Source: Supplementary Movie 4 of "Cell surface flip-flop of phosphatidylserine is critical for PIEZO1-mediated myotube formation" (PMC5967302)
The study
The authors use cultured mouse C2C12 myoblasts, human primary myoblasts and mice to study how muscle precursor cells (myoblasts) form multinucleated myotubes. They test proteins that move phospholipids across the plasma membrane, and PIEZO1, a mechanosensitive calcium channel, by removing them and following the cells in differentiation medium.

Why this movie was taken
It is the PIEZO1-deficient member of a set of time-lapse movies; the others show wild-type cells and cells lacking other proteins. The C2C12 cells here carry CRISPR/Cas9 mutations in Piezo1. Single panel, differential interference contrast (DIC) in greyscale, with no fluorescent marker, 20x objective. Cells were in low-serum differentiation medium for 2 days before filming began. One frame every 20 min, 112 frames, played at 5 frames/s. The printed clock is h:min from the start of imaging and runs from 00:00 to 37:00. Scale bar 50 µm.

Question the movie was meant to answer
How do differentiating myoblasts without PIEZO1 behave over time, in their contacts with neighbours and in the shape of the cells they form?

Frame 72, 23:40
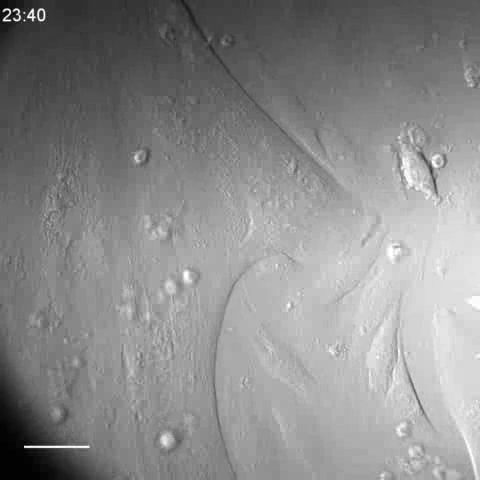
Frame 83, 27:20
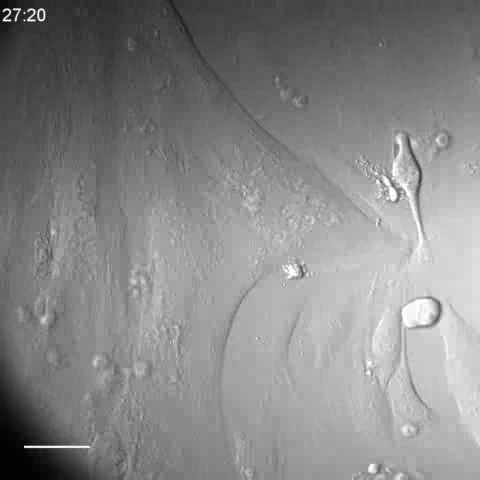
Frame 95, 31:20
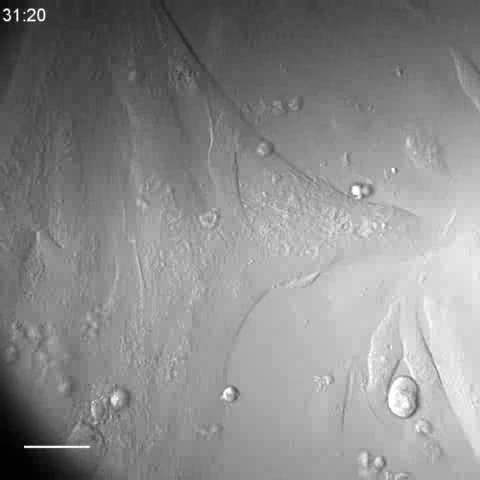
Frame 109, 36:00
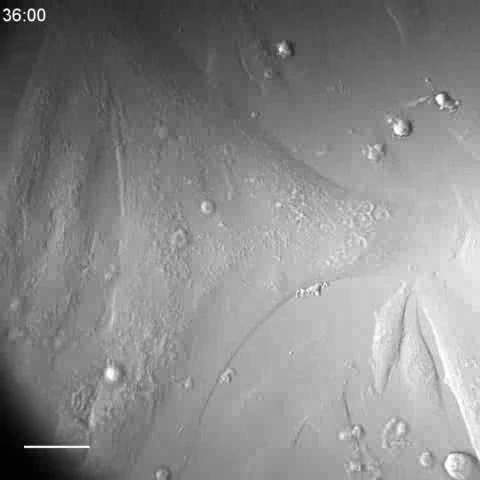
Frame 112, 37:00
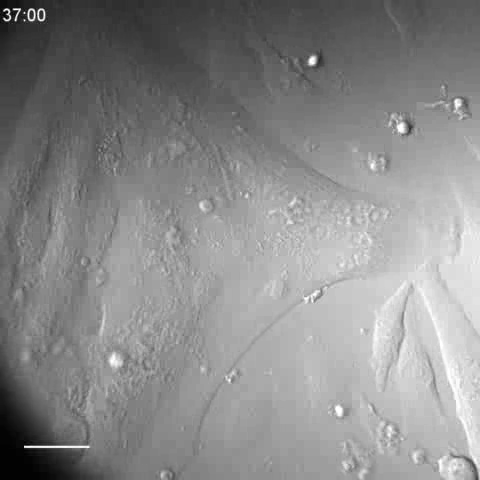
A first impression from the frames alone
A cell appears to empty through its foot into the sheet and deliver a nucleus-like body. Seen: the spindle stays raised while its flared foot touches the corner. By 29:20 (frame 89) its margin sweeps continuously into the sheet's edge. By 30:20 (frame 92) the raised body is gone and one rounded body lies at the corner, and by 31:20 that body is in line with the sheet's other rounded bodies. Inference: the opening forms at the tip of a process and the cell body follows, so the sheet may gain a nucleus and also inherit the partner's adhesion site. The corner then extends in the direction of the former foot. The background does not say that a sheet grows by taking over its partners' footholds. Sliding under the edge is not excluded.

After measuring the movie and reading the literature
A spindle cell merges into the sheet's corner
One lone muscle precursor cell touching the corner of a giant multinucleated sheet loses its outline within about an hour while what looks like its nucleus moves into the sheet, which is best read as ordinary cell fusion near the end of a cell process.

What could not be tested comes first: there is no membrane, cytoplasm or adhesion marker, and frames are 20 min apart. So fusion is inferred, the position of the opening is unresolved, and adhesion takeover is untested.

The event itself is real, once. A raised spindle-shaped myoblast sends a process toward the pointed corner of the PIEZO1-deficient sheet and has a flared foot beside it from about frame 82. The process thickens from 4 to 12 px by frame 88 and 22 px in frame 89. In frame 89 its margin runs smoothly into the sheet's upper edge. In frame 90 the cell is a low wedge on the corner, and by frame 91 its outline is gone. A ring with a bright central spot, very probably the nucleus, can be followed about 33 µm from the spindle into the row of sheet nuclei, with three less distinct frames. Drift is at most 0.2 px.

The first reader's order, opening at the foot and then the body following, is only partly borne out. In fixed boxes, relief at the neck fell a frame before the body's. When the measuring window followed the cell, neck and body began to fall together at frame 89, and the upper body was lost first at frame 90 while the lower rows stayed high. That agrees with the body moving toward the corner but does not show that the foot opened first.

Fusion remains the best reading, at about 85%. Sliding under the sheet is the main rival; in one crossing in the ATP11A movie both outlines stayed visible. A second likely merger occurs at frames 52-58 of the same movie, where a spindle touching the sheet shortens, fades and leaves a line that joins the sheet margin, without a traceable nucleus. None of the three other movies gave a clear repeat, using a detector that is weak in crowded fields.

The larger claim, that the sheet inherits the partner's foothold and extends that way, is weakly supported. The corner was already advancing before contact, the junction lies some 35-45 px from the former foot, and the later visible tip about 30 px above it. Only a faint lamella speaks for it.

The paper cites this movie for excessive fusion and poor elongation; Fig. 2 and Supplementary Figs 1 and 4 show none of its frames. Fusion at a protrusion of the advancing myoblast is published with labels in 85% of 46 events (PMC8693863). This is a clear view of a known process.

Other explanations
1) The spindle slides under or over the sheet without fusing (about 0.10). For: no membrane marker. Against: in 1 crossing seen in the ATP11A movie both outlines persist (frames 60-71); here no outline is seen after frame 91 and the nucleus-like body takes a place among the sheet's.
2) The cell flattens beside the sheet as an unfused lamella (about 0.03). For: a faint lamella to the right. Against: the nucleus-like body moves into the corner and the later edge encloses it.
3) Death or detachment (about 0.01). Against: no rounding or fragmentation; the neighbouring debris predates the collapse (from frame 82) and persists.
4) Drift, focus or splice artefact (about 0.01): drift at most 0.2 px, no duplicates, nearby debris stays sharp.
Comparison: 1 bright round cell at lower right lies against neighbours in frames 86-105, keeps its outline and moves away.

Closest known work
Nearest: PMC8693863 (opened, passages). Labelled primary mouse myoblasts fuse to myotubes at a single place where a protrusion extends from the advancing myoblast, in 85% of fusion events (n=46), with pore expansion filmed. Same: process-led myoblast-to-syncytium fusion. Differs: normal cells, labels, sampling in minutes.
PMC8500716 (opened, passages): myotube filopodia and lamellipodial extensions start fusion on film. PMC11634477 (opened, passages): invadosome proteins at C2C12 tips. PMC13594122 (opened, passages): an actin focus marks fusion sites; events cluster near +1/2 defects.
Left as new: only the untested idea that a sheet takes over its partner's adhesion site; one search of titles and abstracts found no such paper.

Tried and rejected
Neck-before-body order: apparent in fixed boxes, not supported with a moving window. Drift and duplicate artefacts: excluded. Automatic edge tracking was unreliable before frame 90 because debris and the spindle dominate, so earlier edge and corner positions are by eye. The relief-loss detector mostly returned debris and migrating cells. The left spindle at frames 38-60 is ambiguous. ATP11A frames 14-28 and 60-82 give no clear repeat. The second likely merger gave no traceable nucleus. The first script failed on an import.

